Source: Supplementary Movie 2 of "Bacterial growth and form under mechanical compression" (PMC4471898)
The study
The authors press live Escherichia coli in a microfluidic device and examine growth, shape, division and cell wall synthesis under the load. Air pressure pushes a flexible PDMS layer down onto cells on a coverglass; micropillars set how far it can descend (typically 0.8-0.9 µm, slightly less than the roughly 1 µm cell thickness).

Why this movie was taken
It follows cells over a long compression. It is a single-panel view that appears to be phase contrast, with no fluorescent marker shown. The large round objects in a regular pattern are the micropillars (6 µm in diameter, 10 µm spacing), which give a rough scale; there is no scale bar. Cells are in flowing LB medium at 37 °C, and no drug treatment is stated for this movie. The strain is not stated; it is probably WM2724, an MG1655 derivative. The printed clock (h:min:s) runs from 00:20:00 to 01:32:00 over 7 frames, about 12 min apart. Whether the clock counts from the start of compression is not stated.

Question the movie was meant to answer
What happens, if anything, to the shape and size of the cells during prolonged compression?

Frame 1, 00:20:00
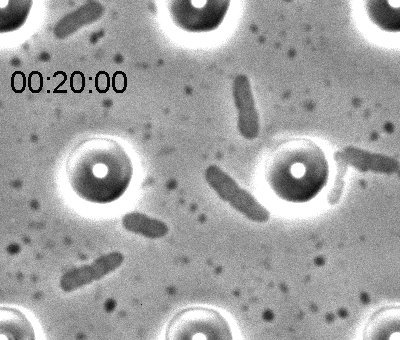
Each *E. coli* cell here is a pressurised rod: turgor pushes the membrane against a thin peptidoglycan wall, whose covalently linked mesh carries the tension and holds the shape. In normal growth, MreB-guided synthesis inserts new wall along the sides, so the rod elongates at nearly constant width until FtsZ-directed synthesis builds a septum at midcell. The PDMS ceiling, held up by the pillars, presses on the top of the cell. Unless it loses water, a flattened cell must spread sideways, stretching or remodelling its wall. The experiment asks whether that shape stays fixed or whether continued growth under load gradually changes it.

The ceiling has been down for 20 minutes, since the clock runs on from the companion compression movie of this same field. There the cells averaged 1.0-1.15 µm wide just before contact, about 1.2-1.3 µm within seconds of it and 1.23-1.34 µm at 3 minutes; now they average about 1.3-1.4 µm, with their widest parts near 1.6-1.7 µm. Most of the spread so far was therefore the immediate flattening, with a slower part added since. The cells are still recognisable rods, and their uniformly phase-dark bodies suggest that they have kept their dense cytoplasm and have not lysed. Lengths run from about 3.8 to 6.4 µm, as expected from mixed cell-cycle stages. The cell at lower left has a shallow waist near its middle that was already faintly present before compression, so it is probably a starting septum; one half is wider than the other, an early sign of uneven widening.

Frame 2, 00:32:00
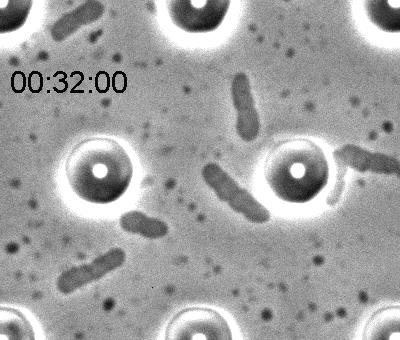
The cells are still growing under the load, but the new wall now goes into width as well as length. Over these 12 minutes the rods lengthen only about 5-10% and broaden by a similar, roughly estimated amount, whereas unconfined *E. coli* in LB at 37 °C would typically elongate by 40% or more, mostly at constant width. Such gradual broadening suggests that the wall is being remodelled, probably because the flattened shape disturbs where MreB-guided synthesis inserts material. Slow yielding of the wall, or a ceiling still settling, could also contribute.

The widening is uneven. The short cell by the pillar and the long central cell now show clearer waists between broader regions. These may be early septa, or places where the wall yields less than its flanks; no cell has separated yet. The bodies look slightly paler, perhaps from thinning or diluted cytoplasm, but they remain phase-dark, with no sign of lysis.

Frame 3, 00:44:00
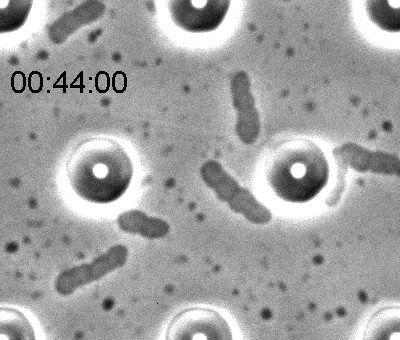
The cells keep enlarging slowly, so the load has not locked the shape. Most rods gain about another 5-9% in length and 3-7% in mean width over these 12 minutes. If the gap height is nearly fixed, footprint tracks volume, and the 9-13% rise in footprint is well below the usual LB rate. The similar increments in successive intervals fit continuing growth better than a brief elastic response. New wall is probably being made, but enlargement alone does not prove it: in other experiments *E. coli* envelopes kept expanding by tens of percent after wall insertion was blocked, until the cells lysed (PMC10350831).

The waists persist in the same relative places as the rods lengthen, near midcell and, in the central and upright cells, also near a quarter or three quarters of the length, so extension is spread along the body rather than confined to one pole. Those positions suit present and future division sites, whose wall could resist widening. None is constricting, however: the central cell's mid waist grows from about 1.5 to 1.6 µm, widening along with its flanks. The waists are therefore places that spread less, and active septum closure is not seen. The bodies remain phase-dark, so the widening wall is still holding the cytoplasm in.

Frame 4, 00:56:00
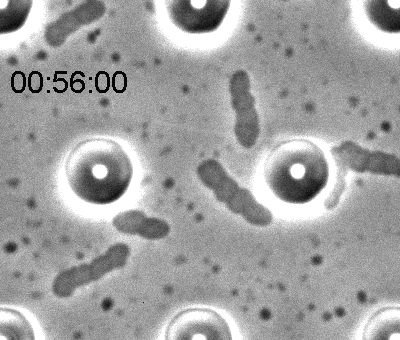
The rods continue to enlarge at nearly the same pace, with length up about 5-7% and footprint about 9-10%, and their outlines become more scalloped. Broad segments bulge between narrower ones, most clearly in the lower-left rod and the upright one. Wall growth or yielding is therefore patchy along each body, probably because some zones, including possible division sites, resist widening; these narrow zones still hold or gain width, so they are not closing.

In the short cell beside the pillar, the half nearer the pillar extends while the other end stays almost still, so this cell's growth is now lopsided. That half has also turned paler than its sister, with a step at the waist, a difference already faint 12 minutes ago. A sealed septum between two compartments could keep such a step, but it is not established here, because the paleness need not mean dilute or leaking cytoplasm. In the companion movie of GFP-expressing cells, a cell end pressed against a pillar also goes pale in phase contrast while its GFP signal stays brighter than in the rest of the cell. The pillar's halo, or a taller gap beside the pillar, is thus a likelier reason for the paling than water uptake or thinning. The halves remain attached and neither has lysed.

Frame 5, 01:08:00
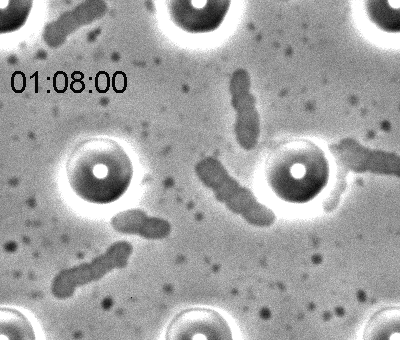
Enlargement slows in this interval. The long rods gain about 4-5% in length and their mean width hardly changes, so footprints rise by roughly 3-9% after some 9-13% in most rods over each of the two preceding intervals. The slowing could reflect a falling growth rate under sustained load, or cells becoming slightly taller against the compliant ceiling; a top view cannot separate these.

The irregular shapes already formed are kept rather than smoothed out. In the lower-left rod, the regions near both ends swell further into knobs, about 2 µm across, with sharper shoulders, while the middle stays near 1.4 µm. In unconfined *E. coli* the polar caps are nearly inert, so this swelling probably comes from wall just beside the caps. Because the bulges stay in the same places, the shape may be being built into the peptidoglycan as new material is inserted, although local wall yielding would look similar.

The short cell beside the pillar keeps its paler, pillar-side half, and the halves remain attached. No cell has separated in 48 minutes, about two usual LB generations, but footprints have grown only some 40-55% in that time, so few divisions would be expected; impaired constriction or daughter splitting remains possible. All the rods remain phase-dark and unlysed.

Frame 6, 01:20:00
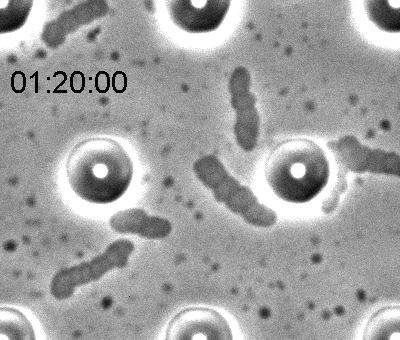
The cells are still enlarging at the reduced pace. The upright, central and lower-left rods and the short cell each lengthen by only about 3-5% in 12 minutes, with slight widening, and the footprints of the long rods rise by about 6-8%, much like the previous interval. Wall synthesis probably continues, because an expanding envelope without new wall would be expected to fail in time, and none of these cells visibly lyses.

Each bulge and notch stays at the same relative point along its cell while the rod grows around it. In the central cell the notches remain near one third, one half and three quarters of the length, and the middle one continues to widen with its flanks. This fits a pattern written into the wall and not being corrected back to an even rod, though the ceiling is still pressing and may help hold it.

In the short cell, the paler half shades gradually toward the pillar, and the right-hand cell is also paler at its pillar end, so nearness to the pillar, through halo or local cell height, explains the contrast better than a difference in cytoplasm. The halves remain attached. No rod separates, so slow enlargement continues without completed division.

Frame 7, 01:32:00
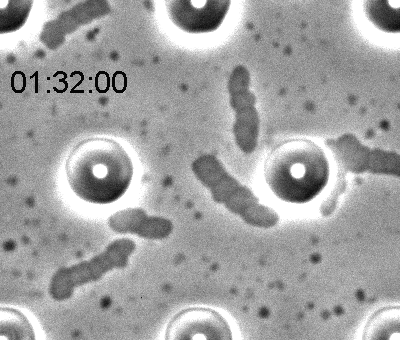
The cells keep enlarging slowly and keep their acquired shapes, which fits continued wall insertion into an already distorted peptidoglycan mesh. The four fully visible rods lengthen by only about 3-4%, slightly less than in the previous interval and about half the early rate. Length alone would take some four hours to double at this pace, far longer than is usual in LB, though slight broadening adds footprint. Bulges and notches hold their places, and the right-hand cell's pillar-side end spreads a little further.

In the central cell, the segment nearest the pillar is now paler, with a fairly sharp, curved edge at the three-quarter notch, and a fine arc also crosses the upright cell's waist. Septa could lie there, but several cells pale toward a pillar, so halo or local cell height may contribute, and neither waist has narrowed: the central cell's mid waist is now almost 2 µm wide, against about 1.4 µm at 00:20.

No rod has separated or visibly lysed over 72 minutes. Prolonged compression thus produces broad, irregular, slowly growing cells; whether this shape would survive release is not tested here.

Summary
*E. coli* holds its shape with a peptidoglycan wall under turgor tension. Growth normally adds side wall at nearly constant width until a septum divides the cell. Here a ceiling flattens the cells, and the shape drifts as they grow. A companion movie shows the same cells being compressed: average width rises from about 1.0-1.15 µm to about 1.2-1.3 µm within seconds, then slowly. At 00:20 after compression they are fairly straight rods averaging 1.3-1.4 µm. By 00:32-00:44 they are longer and broader, and notches appear near midcell and near quarter positions. Scalloping deepens, bulges and notches keep their relative places, and enlargement slows from about 10-12% in footprint per 12 minutes to about 5-6% after 00:56. By 01:32 the four fully visible rods are roughly 30-40% longer, the central one is about 30% wider, and the three long rods' footprints are up by about 60-70%. Growth is slower than is usual in LB, although footprint is only a proxy for volume. No fully visible rod separates or visibly lyses. Patchy wall insertion is the likely process, but wall yielding or a settling ceiling could contribute.

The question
Prolonged compression makes these cells larger in outline, wider and progressively irregular; they do not settle into a fixed flattened shape. Comparing 00:20 with 01:32 shows this best: straight rods become broad, notched bodies, and the lower-left rod gains swollen ends. The frames at 00:44, 00:56 and 01:20 show that the change is gradual. Together with the companion movie, two phases can be told apart: an immediate flattening in seconds and a slow widening over more than an hour, too slow to be only the first elastic response. The movie answers the shape and footprint question clearly, but size as volume only partly, because cell height is not measured. It does not establish cause: there is no uncompressed control over the same time and no release, and few cells are followed. Wall synthesis itself is inferred, since envelopes can enlarge for a while without it (PMC10350831).

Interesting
1. Notches persist near midcell and quarter positions, notably in the central and upright rods, which suits present and future division sites. They do not constrict: the central mid notch widens from about 1.4 to almost 2 µm, in step with its flanks. They could be division-site wall that resists widening, or merely stiffer wall. Persistence is clear; identity is uncertain. FtsZ-GFP, a membrane dye and photobleaching of cytoplasmic GFP would test for rings and sealed septa.

2. The right-hand cell fans out and pales at its pillar-side end, and the short cell's pillar-side half is also paler. In the companion GFP movie a pillar-side end likewise fans out and pales in phase contrast but keeps the brightest GFP, which argues against dilution or thinning and suits a taller gap beside the pillar plus halo. The widening is fairly certain; a pillar effect is plausible, yet the lower-left rod also swells at its end away from its nearest pillar. Mapping cell height and imaging fluorescent D-amino acids against pillar distance would help.

3. A very pale, thin body curves beside the same pillar. In the companion movie a phase-dark body stands there before compression and a grey rod lies in its place as the ceiling lands, fading further within seconds. Between 00:20 and 01:32 its free end advances about 1 µm and swells, while what seems to be its other end moves the opposite way. It is therefore probably a growing cell dimmed by the pillar, not a displaced ghost, though leakage at compression is not excluded. Propidium iodide with cytoplasmic GFP would distinguish these.

